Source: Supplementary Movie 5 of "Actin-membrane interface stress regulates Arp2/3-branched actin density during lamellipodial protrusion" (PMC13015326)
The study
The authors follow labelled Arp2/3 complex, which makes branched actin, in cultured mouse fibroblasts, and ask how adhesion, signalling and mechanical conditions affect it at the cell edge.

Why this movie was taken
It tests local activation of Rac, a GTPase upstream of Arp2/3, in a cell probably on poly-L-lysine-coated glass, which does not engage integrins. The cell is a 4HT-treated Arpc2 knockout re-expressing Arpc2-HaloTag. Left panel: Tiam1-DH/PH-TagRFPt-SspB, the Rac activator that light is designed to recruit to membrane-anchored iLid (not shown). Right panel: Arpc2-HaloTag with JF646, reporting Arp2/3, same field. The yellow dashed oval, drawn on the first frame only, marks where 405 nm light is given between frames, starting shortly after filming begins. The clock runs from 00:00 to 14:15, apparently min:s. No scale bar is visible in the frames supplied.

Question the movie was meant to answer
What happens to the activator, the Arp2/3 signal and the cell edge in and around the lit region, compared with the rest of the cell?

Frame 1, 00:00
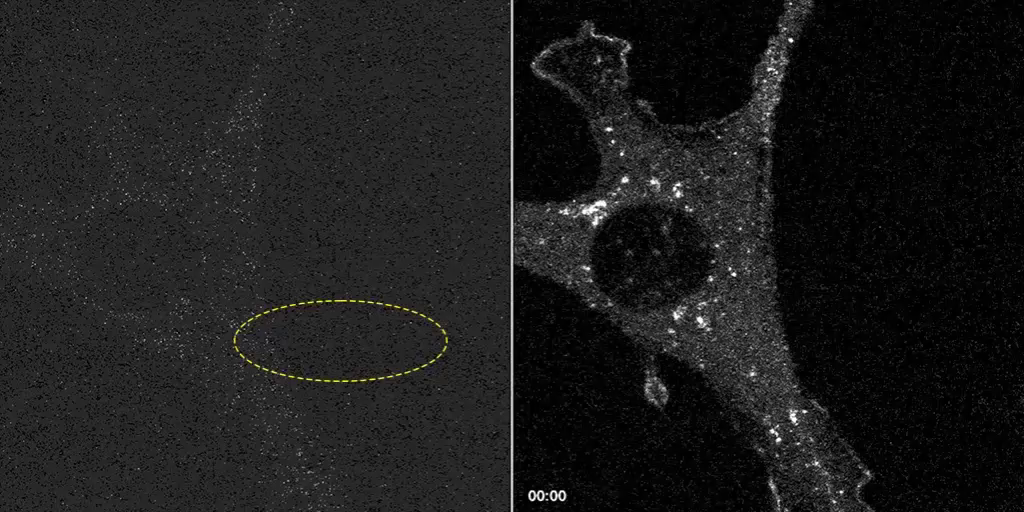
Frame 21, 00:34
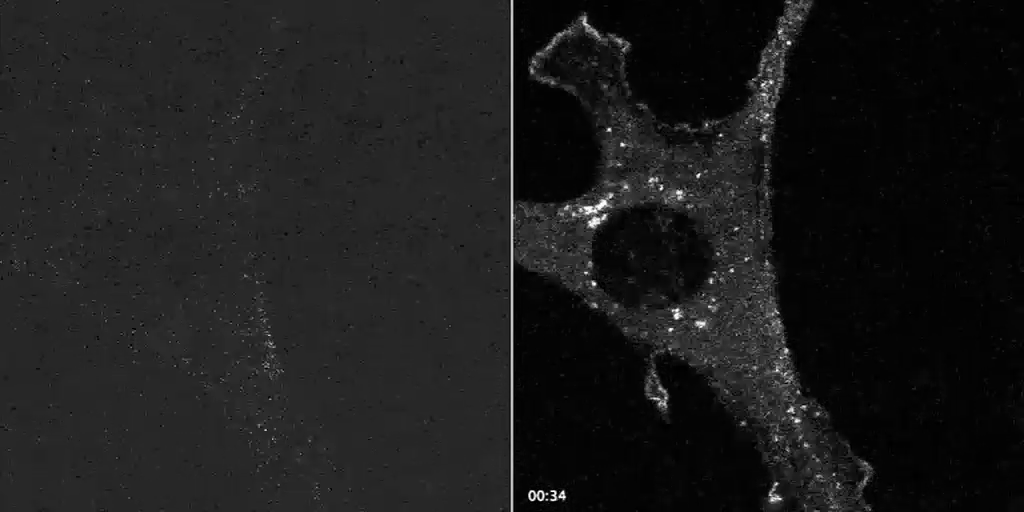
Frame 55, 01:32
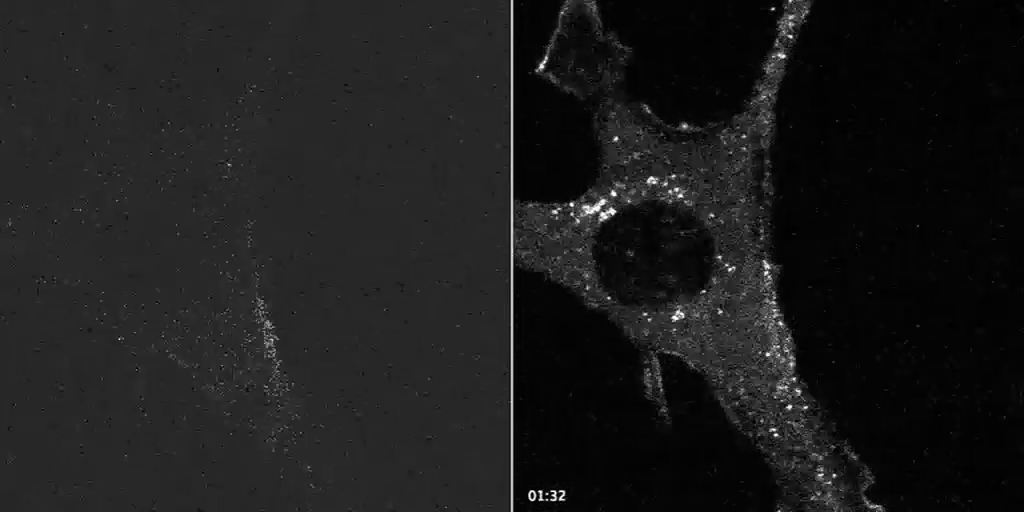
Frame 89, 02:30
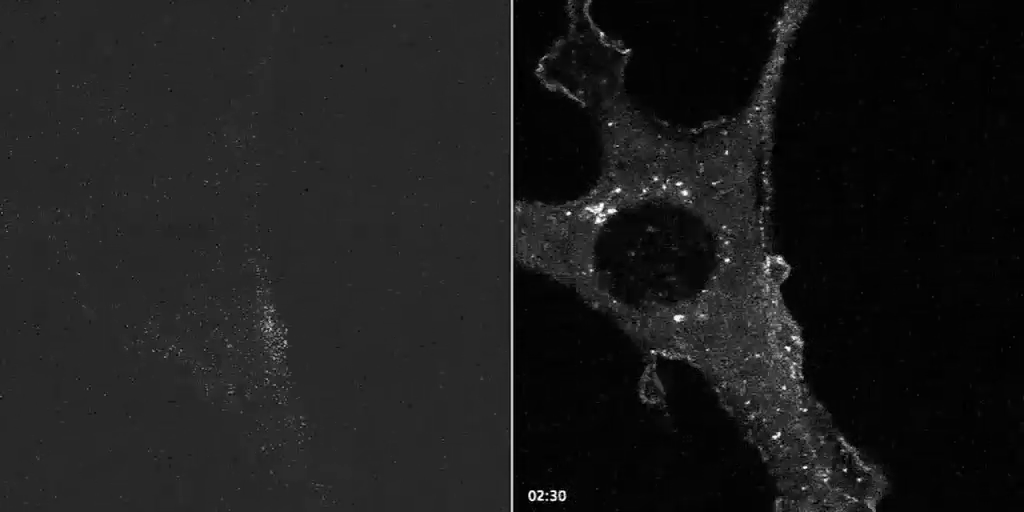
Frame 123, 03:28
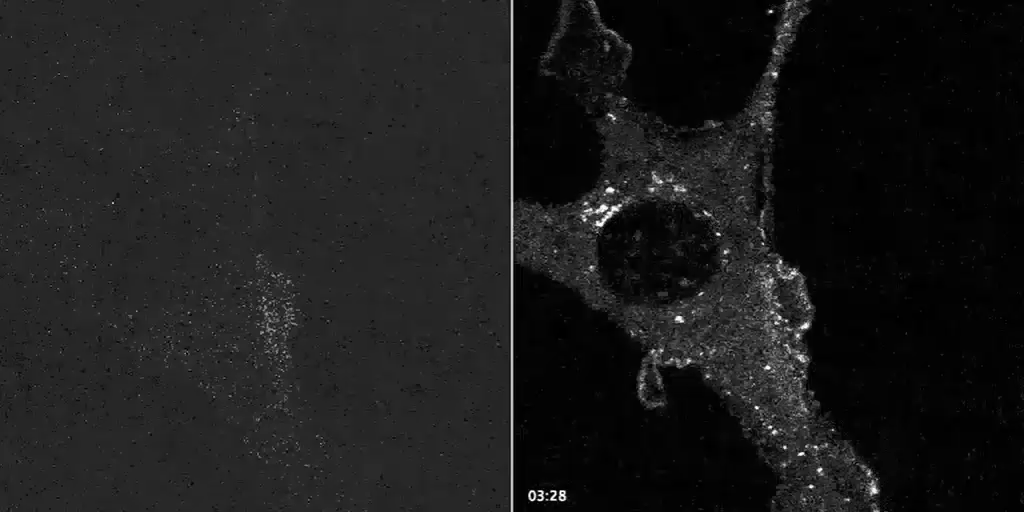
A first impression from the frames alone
Nucleus and rear edge shift toward the lit side, with nuclear movement starting before visible protrusion. Frames: the nucleus drifts toward the lit flank by roughly a fifth to nearly a third of its diameter. It moves from the first minutes, and the opposite concave edge follows mainly late. The concave edges between the upper processes stay nearly fixed, which argues against stage drift. Knowledge: pulling by a protruding front should follow protrusion. Inference: the early movement may reflect relaxed tension in the lit flank, a long-range contractile response at the opposite side, or drift already under way before light.

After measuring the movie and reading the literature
Nucleus drifts to lit side, perhaps before light
In one fibroblast lit on its flank to switch on Rac, the nucleus crept about a quarter of its width roughly towards that flank, but it may already have been moving before the light, so the movie cannot show that the light caused it.

The decisive tests are missing: several minutes of film before light, an unlit control and a second lit fibronectin cell. Everything below is 1 of 1 cell.

When a fibroblast forms a new front, its nucleus and nearby organelles normally follow. The first reader saw the nucleus move towards a flank where light recruits a Rac activator, apparently before the edge moved.

The drift is real. The nuclear outline moves 29 px, about a quarter of its diameter, at stable area, and perinuclear vesicles travel with it. Some margins stay still and the unlit right margin moves the other way, so stage drift is not the main cause. The direction is 23 degrees off the lit oval. The opposite concave margin retracts later, passing 2 px at 174-250 s against 60 s for the nucleus.

The order of nucleus and front is unresolved. I first judged that the lit edge led, since it crosses each distance threshold earlier. That test is biased: a slower object crosses later even when it starts first, and a simulated nucleus starting at 0 s would cross slightly later than the real one. Onset fits place the nucleus at 0-3 s, with upper limits of 14-25 s, the lit edge mostly at 8-16 s, and the edge facing the nucleus at 52-76 s in the longest fits. The reader was therefore right that nuclear movement is not later than visible protrusion there. But light begins only between 13 and 17 s, and the nucleus already has a positive slope before that, worth less than one pixel. The reader's own third alternative, drift under way before light, is thus the best supported, at about 0.6. A start at the light cannot be excluded.

Nuclear speed also does not track the edge: 1.7 px/min in the surge, 2.0 in the stall, 2.8 at the end, correlation 0.36 over 18 windows. Pulling by the front remains possible; pushing by the opposite margin fits poorly because that margin moves late. No cause was tested.

Neither lit movie tried repeats it. In methylcellulose the nucleus moved 69 degrees off the light despite a large protrusion; the PLL track is unreliable.

Figure 2E shows this cell on fibronectin, not poly-L-lysine. In the text passages, Figures 2 and 8 and the supplement search, the nuclear movement is not reported. The nearest opened paper reports opposite-pole Rho after local Rac in HL-60 cells. Interest is low.

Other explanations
1. Light-made front pulls or leads the body forward: about 0.25. For: fibronectin cell with real protrusion; edge 3-6 times faster from 1 to 4 min. Against: onset fits place the nucleus no later than the edge, and before the edge stretch facing it; speed is 1.7 px/min in the edge surge (2-4 min), 2.0 in the stall (4-6), 0.6 at 6-8, 2.8 at 12-14 min.
2. Fast tension change in the lit flank releasing the nucleus: about 0.06. For: nucleus not later than the edge. Against: movement may precede light; no tension readout.
3. Long-range contraction at the opposite margin: about 0.06. For: known after local Rac in HL-60; margin retracts. Against: it passes 2 px at 174-250 s, the nucleus at 60 s, at similar speeds; no Rho or myosin reporter.
4. Stage drift, focus or encoding: about 0.03. Against: static and oppositely moving edges, stable area; duplicate frames removed for timing.

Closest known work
Nearest opened: PMC13279283 (passages): local opto-PI3K or opto-TIAM1 rapidly raises Rho and myosin at the opposite pole of HL-60 cells. Same: local Rac, opposite-side response. Differs: neutrophil-like cells, Rho measured; nucleus not the readout in passages read. PMC8963884 (passages): local iLID opto-Cdc42 turns the nucleus-Golgi axis in RPE1 over about 3 h; differs in GTPase, readout and time. PMC11338266 (passages): pulling ahead of the nucleus through nesprin-2/LINC and pushing from the rear, in confined cells without optogenetics. Lead from memory only, not opened: Wu et al. 2014 Biophys J, 'Actomyosin pulls to advance the nucleus in a migrating tissue cell' (Rac1 photoactivation in fibroblasts); not returned, guessed id unavailable. Left as new: only the description of this one cell.

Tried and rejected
Threshold crossing as a test of order: biased against the slower nucleus, shown by simulation, so withdrawn. First 3 min broken-stick fit: edge 0.85 min, nucleus 0.1 min at its search bound; replaced by fits from 0 s over 60, 90 and 120 s. Edge onset depends on window and threshold (34 s in one fit). Phase-correlation flow failed with a code error. Template tracking of edges slid or followed vesicles. PLL nucleus not reliably segmented.

